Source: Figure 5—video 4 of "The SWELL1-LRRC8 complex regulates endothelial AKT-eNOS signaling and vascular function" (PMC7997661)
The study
LRRC8A is a subunit of the volume-regulated anion channel. The authors deplete it in cultured human umbilical vein endothelial cells (HUVECs), or delete it in mouse endothelium, and examine channel currents, intracellular signalling, responses to mechanical stimuli and vascular function.

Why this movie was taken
It belongs to the laminar shear flow experiments. A HUVEC monolayer was transfected twice with siRNA against Lrrc8a (knockdown), placed in a flow chamber slide and exposed to constant laminar flow at 15 dynes/cm², running from left to right. Videos 1 and 2 show control siRNA cells; videos 3 and 4 show knockdown cells. The treatment is known from the caption; it is not printed in the frames. Single panel, bright field, no fluorescent marker. Images were taken every 20 min for 24 h; the printed counter runs from Timepoint 1 to 73. Scale bar 275 µm.

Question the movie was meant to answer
How do the shape, orientation and movement of LRRC8A-depleted cells behave over 24 h of shear flow?

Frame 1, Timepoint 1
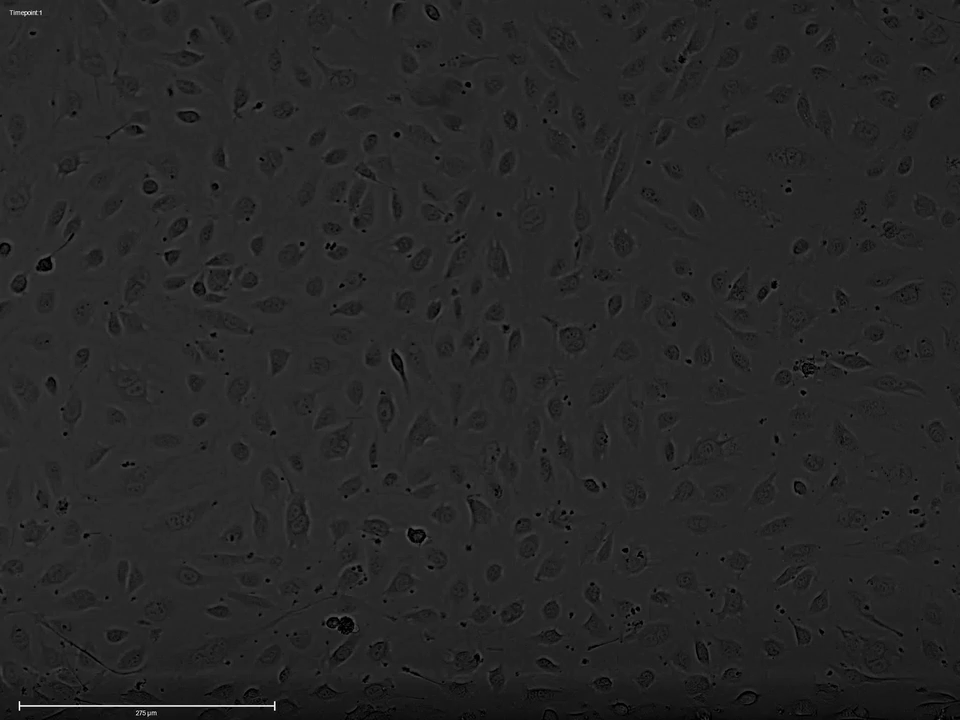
These HUVECs form the kind of single-cell lining that lets a vessel sense blood flow. In endothelium generally, shear stress is felt by the glycocalyx, junctional complexes (PECAM-1, VE-cadherin, VEGFR2), integrins and mechanosensitive channels. Their signals, including PI3K–Akt–eNOS and Rho-family GTPases, remodel actin and adhesions, so that over many hours of steady laminar flow cells elongate and turn parallel to it. LRRC8A is the essential subunit of the volume-regulated anion channel, which passes chloride and small osmolytes. Here it has been depleted, and the movie asks whether cells still convert a 15 dynes/cm² force into shape, orientation and movement.

At the first timepoint the layer shows no common axis. Most cell bodies are oval or polygonal, and the spindle-shaped minority point in many directions, several of them steeply across the left-to-right flow. This serves as the pre-adaptation baseline. Cells are attached and spread, but their thin margins give little bright-field contrast, so mainly the thicker nuclear regions stand out and apparent gaps need not be real. A few cells are rounded, dense and granular, probably dying or loosely attached, although some could be mitotic; one frame cannot tell, nor can it attribute them to knockdown.

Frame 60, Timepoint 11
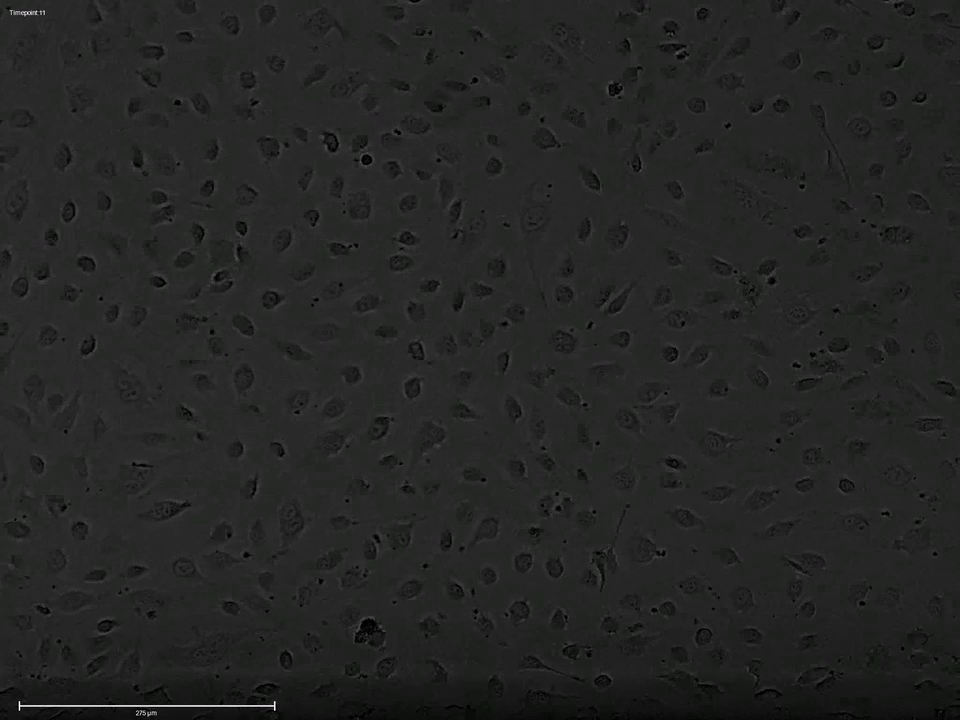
About 3 h 20 min into the recording, the cells have become compact and only a faint bias toward the flow axis has appeared. Many smaller cells now look oval, and the steep spindle-shaped group in the upper part of the layer has shortened and dispersed. Among the still-elongated bodies about half lie within 30° of the flow, up from a third, and the steeply crosswise share has fallen from about 36% to 24%. In other HUVEC studies, early shear activates RhoA, and contraction rounds cells before Rac- and Rho-dependent elongation. A similar phase probably operates here, though losing contrast at thin margins could exaggerate the compaction. Control-siRNA layers filmed the same way are equally compact and equally weakly oriented at this time, so neither feature points to LRRC8A loss.

Cells shift slowly, roughly 5 µm per hour, and large, well-spread cells are not measurably slower than small ones, so the movement gives no sign of stronger adhesion in the large ones. A few cells keep long, thin tails across the flow, probably slow-releasing rear attachments.

One dense, blebbed cell became a touching pair within 20 min and was gone 40 min later, leaving bare space with no spread daughters beside it. That fits dying or dividing cells torn off by the flow better than division and re-spreading. The dark clump crept about 25 µm downstream, as a loosely attached body would.

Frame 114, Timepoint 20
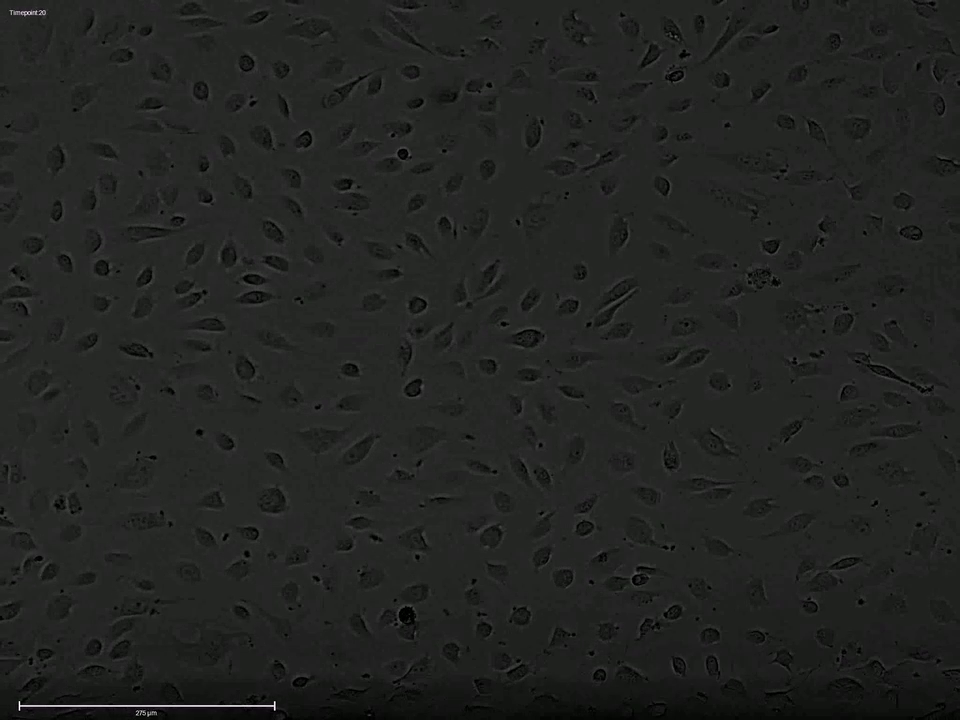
By about 6 h 20 min, the HUVECs have begun to elongate, and a bias toward the flow axis is emerging across the layer. More cell bodies are now spindle-shaped; about half of the elongated ones lie within 30° of the flow and only about one in eight remains steeply crosswise. Oblique cells persist, including a parallel pair in mid-layer. The shift from compact to longer shapes supports the earlier idea of a transient contractile phase. Renewed Rac-driven protrusion and stress-fibre assembly probably stretch the cells, so LRRC8A depletion has not abolished shape change, nor has it prevented the first turn toward the flow.

Cells still migrate and exchange neighbours. The tailed cell low in the layer appears to have drawn in its crosswise process, compacted into a dense body and then moved downstream. Rear release through actomyosin contraction would explain this, though rounding could also mean failing adhesion. The dark clump moved roughly 40 µm downstream, more than before, and became more compact, consistent with drag on a weakly attached body rather than directed migration.

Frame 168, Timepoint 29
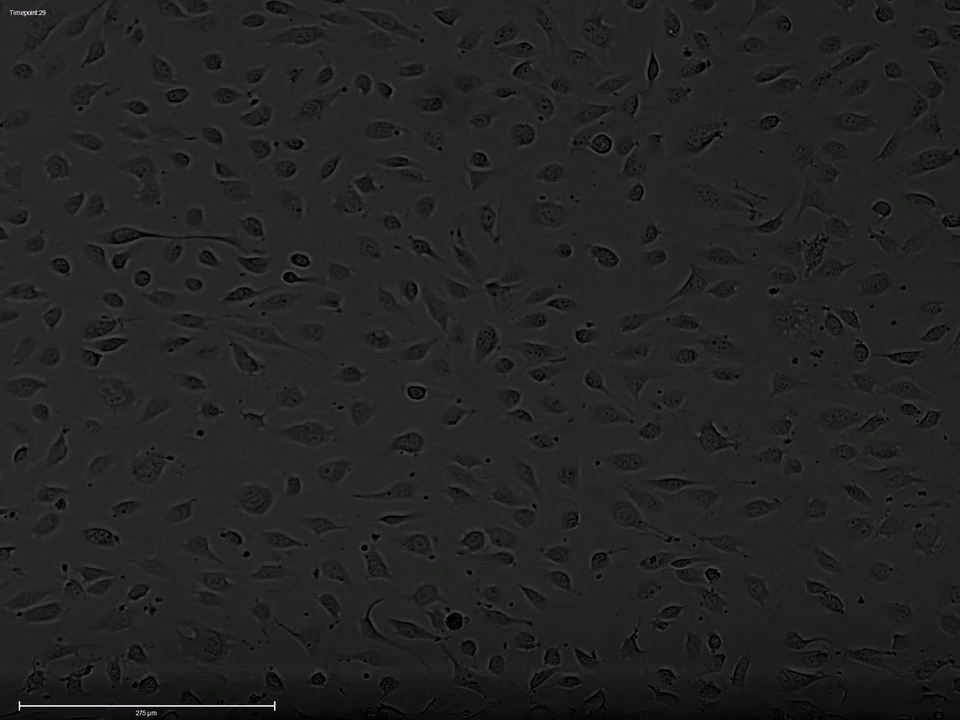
By about 9 h 20 min, the HUVECs increasingly share the flow axis: about two thirds of the elongated bodies now lie within 30° of it, notably in the lower-middle part of the layer, and fewer than one in ten is steeply crosswise. Oval and oblique cells remain among them. The LRRC8A-depleted layer can therefore build polarity and orient it to flow, probably through stress fibres and Rho/Rac-controlled adhesion turnover.

The clearest stretching is in the upper upstream region, where one cell drew out a thin process until it spanned roughly 150 µm along the flow. Its body stayed at the upstream end, so flow did not simply carry the whole cell along. The mid-layer parallel pair separated as one cell thinned obliquely; a broad-fronted cell near there now trails a narrow tail, suggesting front protrusion outpacing rear release.

One dense cell stayed rounded in place for all 3 h, longer than a typical mitosis, so arrest, injury or weak spreading is more likely. The dark clump advanced about 50 µm downstream, mostly early, then slowed, perhaps catching on neighbouring cells. Controls are still needed to attribute the remaining disorder to knockdown.

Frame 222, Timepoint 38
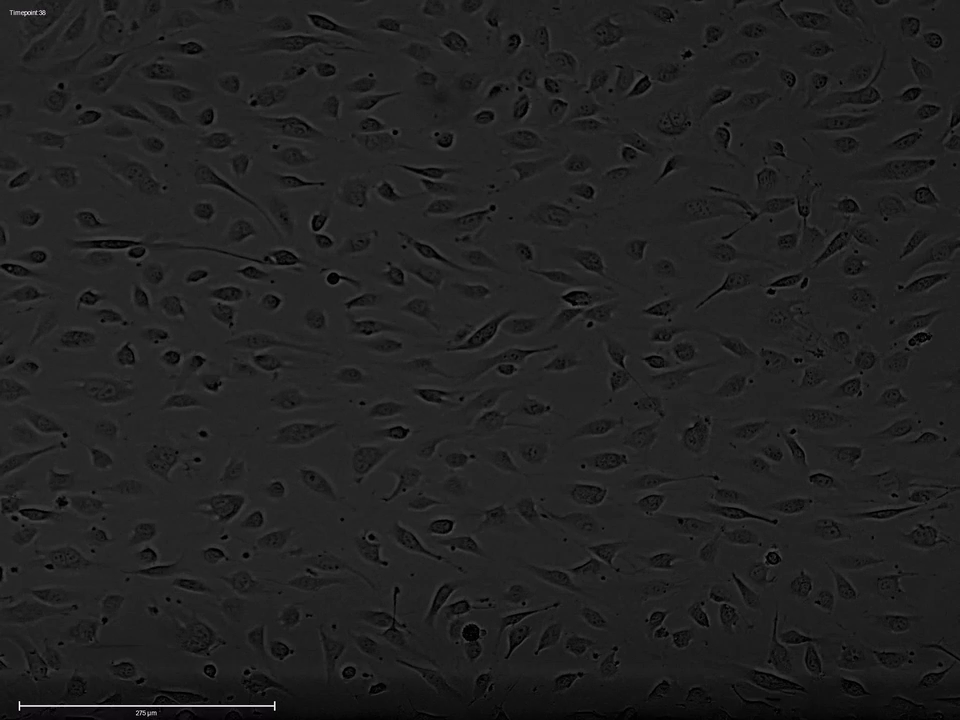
About 12 h 20 min in, the LRRC8A-depleted HUVECs have become more clearly elongated, and almost three quarters of the elongated bodies now lie within 30° of the flow. Oblique cells still fill mid-layer, and some stay steeply crosswise near its lower edge. Polarisation is therefore spreading, probably as stress fibres and adhesions reorganise, but alignment is incomplete; how much of this reflects knockdown still needs controls.

The long upstream process has reached a second cell body and seems to continue faintly past it, so one very long cell crossed by a neighbour is likelier than a tether between two cells. The long cell's body thinned and crept upstream while the neighbour moved downstream, and together they span about 250 µm. Opposite movements this close together suggest each cell pulls on its own adhesions rather than being carried by drag.

A dense, round mid-layer cell re-spread into a spindle, so rounding there was reversible. Nearby, a round cell moved roughly 45 µm downstream behind a shortening forward process, suggesting traction possibly assisted by drag. The dark clump moved only about 20 µm, consistent with it being caught on the layer.

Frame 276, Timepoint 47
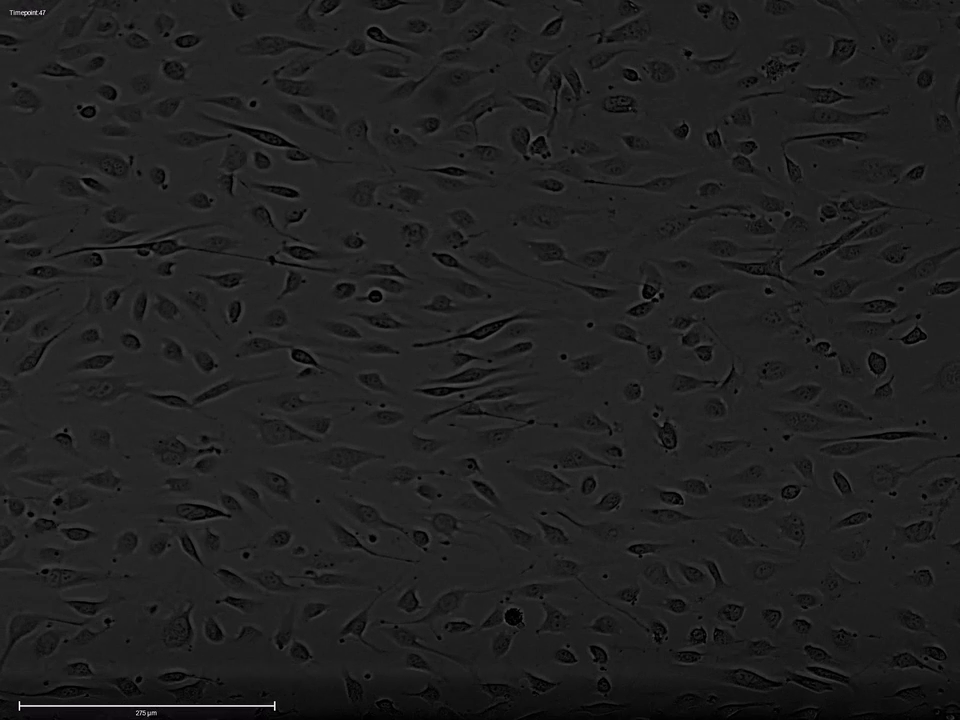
By about 15 h 20 min, the LRRC8A-depleted HUVECs have strengthened their alignment locally, while the layer as a whole is hardly better aligned than 3 h earlier. In mid-layer, neighbouring cells now form a bundle of parallel spindles at a shallow angle to the flow. One cell there lengthened from roughly 75 to 140 µm and swung closer to the flow axis, probably through stress-fibre reorganisation and renewed adhesions at its tips; steric guidance by neighbours may help. Another, upstream, stretched along the flow while its nucleus crept slightly upstream, so drag alone does not explain elongation. Oval and crosswise cells persist, including a steep group near the upper edge, so coordination remains patchy; attribution to knockdown still needs controls.

The very long upstream cell now extends its process well beyond the neighbour it crosses. Its nuclear region moved downstream while its rear stayed attached.

The round cell shifted downstream early, then stalled without clearly re-spreading. The dark clump drifted about 45 µm, resuming its downstream movement.

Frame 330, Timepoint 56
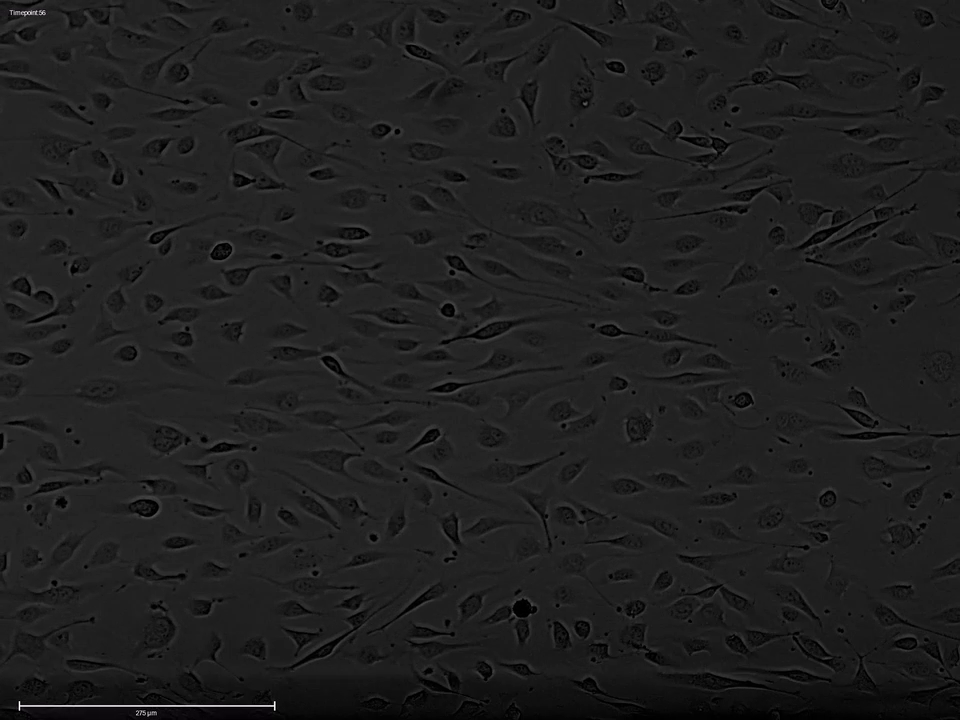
By about 18 h 20 min, the LRRC8A-depleted HUVECs are still swapping polarised shapes rather than settling into one. Many spindles lie near the flow axis, but the mid-layer bundle has loosened, and oblique cells have lengthened low in the layer. Near the upper edge, steep cells first stretched further across the flow, one to roughly 130 µm, then shortened and dispersed. Elongation thus remains reversible and sometimes misdirected; only controls can tie this to knockdown.

The very long upstream cell lost its rear process within about an hour and its body rounded, probably as failing rear adhesions let actomyosin recoil. It kept a thin forward process for nearly 2 h, barely moving, then shifted about 40 µm downstream as that process became indistinct, suggesting reeling-in plus drag.

The round mid-layer cell advanced about 80 µm, mostly in one early jump, without spreading. The dark clump moved about 30 µm downstream, then roughly 20 µm back against flow, so drag alone cannot explain its motion; tethering or transport by migrating neighbours is likely.

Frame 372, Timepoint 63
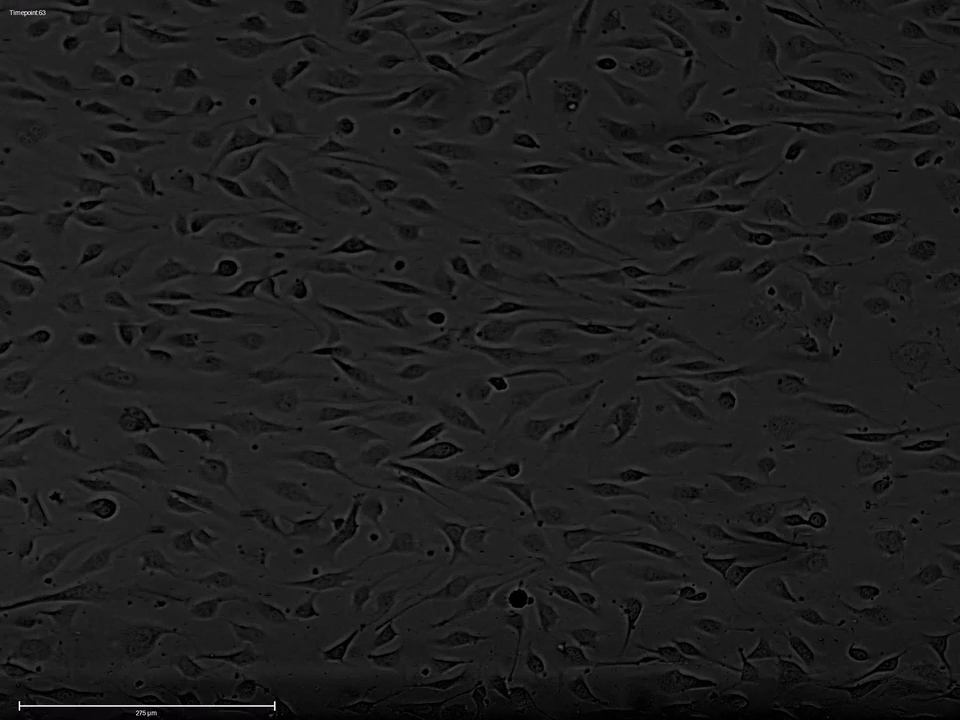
By about 20 h 40 min, the LRRC8A-depleted HUVECs still elongate toward the flow axis, but alignment remains patchy and dynamic. In the upstream mid-layer, small oval and oblique cells have drawn out into nearly flow-parallel spindles, probably as stress fibres and end adhesions reorganise. Oblique cells persist low in the layer. One upper cell moved across the flow while its tail stayed anchored, until the cell spanned about 85 µm; the tail then shortened, so crosswise stretching here reflects slow rear release more than a new protrusion.

Migration is not dictated by drag: a dense, compact cell in the lower upstream region moved about 45 µm against the flow, and a granular neighbour also crept upstream, suggesting active traction.

A tailed upstream cell drew in its process, stayed round for about 40 min, then re-extended a process downstream beside a pale neighbour that had touched it from the start. It therefore re-polarised without dividing. The dense cell near it is the very long cell that recoiled at about 16 h; it has stayed round since and held its place over the last 2 h, much longer than mitosis, so weak spreading or injury fits better. The dark clump barely moved, supporting tethering. Controls must still decide knockdown's contribution.

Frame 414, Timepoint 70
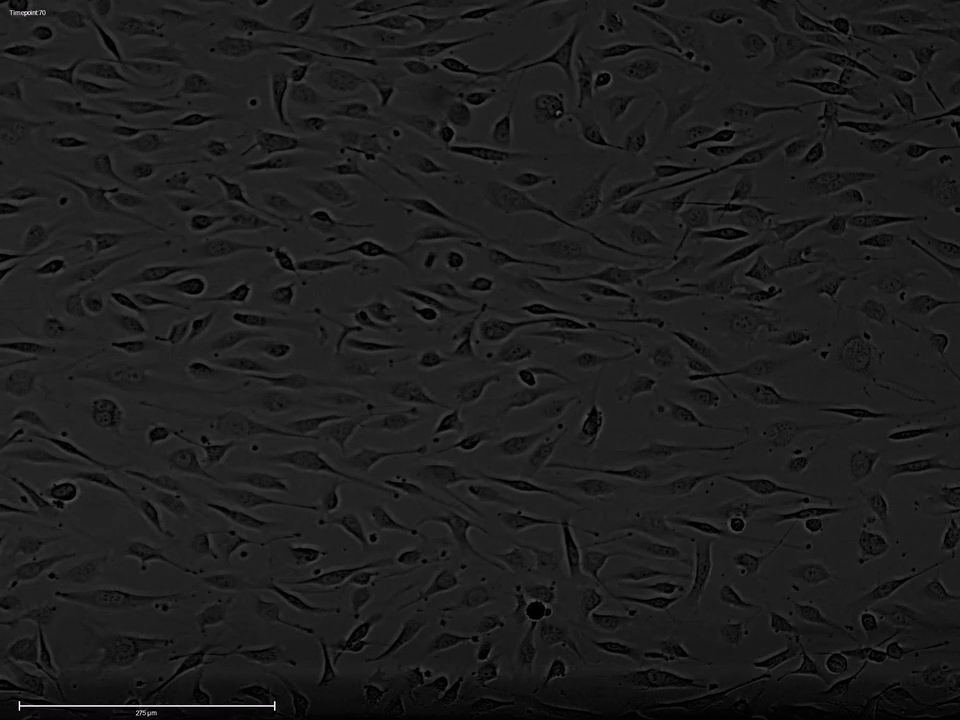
By 23 h, the LRRC8A-depleted HUVECs include many long spindles near the flow axis, especially in mid-layer. Cells have kept lengthening since mid-recording, but orientation is still not settled: steep cells stand near the upper edge and low in the layer, including a broad, curved one across the flow. Attribution to knockdown still needs controls.

Upstream, the granular cell crept about 30 µm against the flow while its partner shifted slightly downstream. The strand joining them thinned and was lost within about 80 min, leaving a remnant on the partner, probably because opposing traction exceeded its adhesion.

Several other cells moved upstream. The compact lower upstream cell travelled about 40 µm, fastest in the first hour, without flattening. A large, pale, well-spread cell near the downstream edge advanced about 50 µm and left thin retraction fibres behind it, so great spread area does not mean immobility. The dense cell that recoiled at about 16 h became teardrop-shaped and moved some 35 µm upstream, so it is alive and motile rather than dying.

One mid-layer spindle rounded up, stayed round for at least 20 min, then vanished, leaving no pair of daughters in its place. Detachment under flow, perhaps during mitosis, fits best. The dark clump drifted only about 20 µm downstream.

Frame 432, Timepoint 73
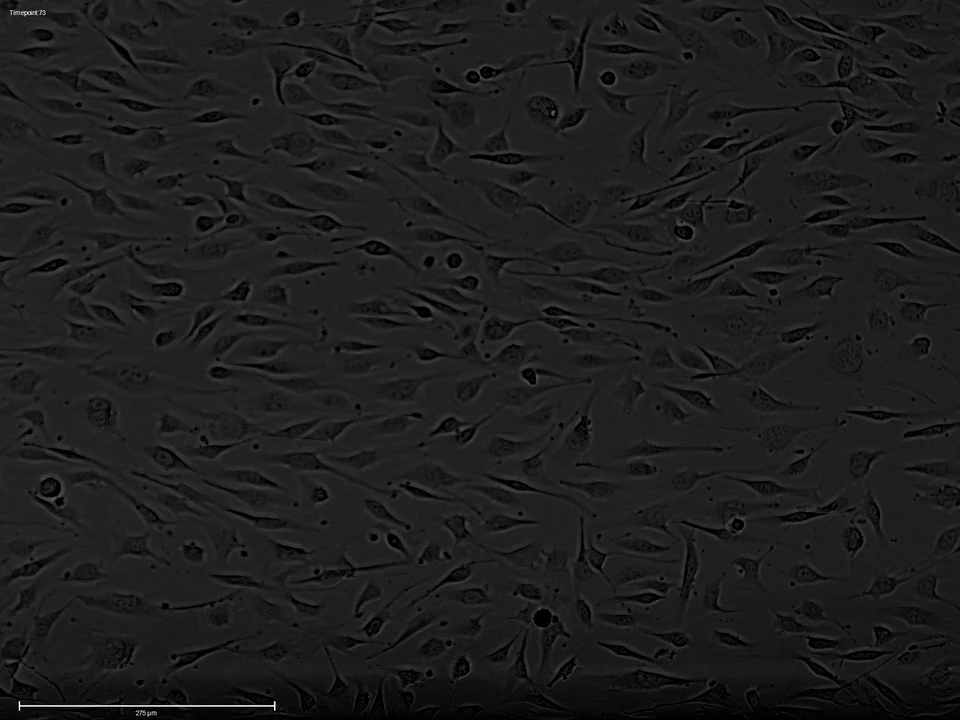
At 24 h, the LRRC8A-depleted HUVECs are long, about three bodies in four more than twice as long as wide, and many mid-layer spindles lie near the flow axis, but direction is still turning over. Low in the layer the broad, curved cell narrowed into a spindle that stayed crosswise, so elongating and aligning remain separable. The layer shows the same split: cells have lengthened steadily since about 12 h while their average alignment to flow has hardly changed. In the control-siRNA movies both kept rising, with cells similarly long but more parallel at 24 h. Depletion has therefore not abolished shear-associated polarisation; it accompanies weaker orientation, although these layers are also sparser than the controls.

Near the upper edge, one spindle became compact within 20 min and was replaced by two equal, touching round bodies by 40 min, fitting mitotic rounding and cytokinesis, though chromosomes are not visible. Downstream, another spindle shortened upstream and rounded in the last 20 min; mitosis or adhesion failure are both possible.

The granular cell's former partner flattened into a paler, triangular shape, probably re-forming adhesions after their connection was lost. The compact lower upstream cell kept going, about 15 µm against flow in this hour, and the dark clump barely moved.

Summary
Endothelial cells sense shear through glycocalyx, junctions, integrins and channels; from other work, the resulting signals remodel actin and adhesions until cells elongate along the flow. Here LRRC8A-depleted HUVECs began as mostly oval or polygonal cells without a common axis (0 h). By about 3 h 20 min many had become more compact, probably through Rho-driven contraction; control-siRNA cells were equally compact then. A bias toward the flow emerged by 6 h 20 min and grew until about 12 h, when almost three quarters of elongated bodies lay within 30° of the flow. After that average alignment levelled off, while cells kept lengthening to 24 h. A mid-layer bundle formed by about 15 h and loosened by 18 h 20 min: processes were extended and withdrawn, and spindles rounded or turned, so polarity was continually remade. Cells migrated in both directions along the flow, about 5 µm/h in the first 6 h and 10–12 µm/h later. One late rounding gave two equal bodies, fitting division; other rounded cells re-extended, migrated or were lost.

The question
Largely answered for this layer. LRRC8A-depleted cells change from compact shapes to spindles about three times as long as wide, but their alignment stops improving after about Timepoint 38 (mean cos2θ, where 1 is parallel to flow, 0.57 there and 0.58 at Timepoint 73). Crosswise cells remain near the upper edge and low in the layer. Measured the same way, control videos 1 and 2 both reach 0.75 with similar elongation, and the other knockdown, video 3, reaches 0.57. Controls also moved together upstream, on average about 80–100 µm in 24 h, while both knockdown layers moved faster but netted only about 20 µm. In other work HUVECs polarise against flow (PMC7960671), so depletion may weaken reading of flow direction more than shape change. Caution: knockdown layers had about 300–320 detected cells against 400–445. Comparing areas of similar density narrowed the alignment gap here but not in video 3. Two movies per condition do not establish the effect, and none shows knockdown efficiency.

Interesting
1. Large, well-spread cells, especially downstream, remain broad while smaller neighbours elongate (Timepoints 47–73). They could be senescent or polyploid, but they are not simply anchored: one moved about 90 µm upstream from about 18 h 40 min, leaving retraction fibres. I am confident of that movement, not of identity. Test with β-galactosidase, DNA content and paxillin staining.

2. Neighbouring spindles share local tilts that differ between regions (Timepoint 73), so cell–cell guidance may set direction alongside flow. The pattern is moderately clear; the cause is a guess, and uneven flow is an alternative. Test by mapping orientation and flow together, varying density and blocking VE-cadherin.

3. A compact cell travelled roughly 100 µm upstream between about 18 h 20 min and 24 h without flattening, and the cell that recoiled at about 16 h later crept upstream while still rounded. Single cells can thus go against flow although the layer does not move upstream together as controls do. I am confident of the movements; lost coordination is a guess, and low density is an alternative. Test with nuclear–Golgi labels, density-matched layers and flow reversal.

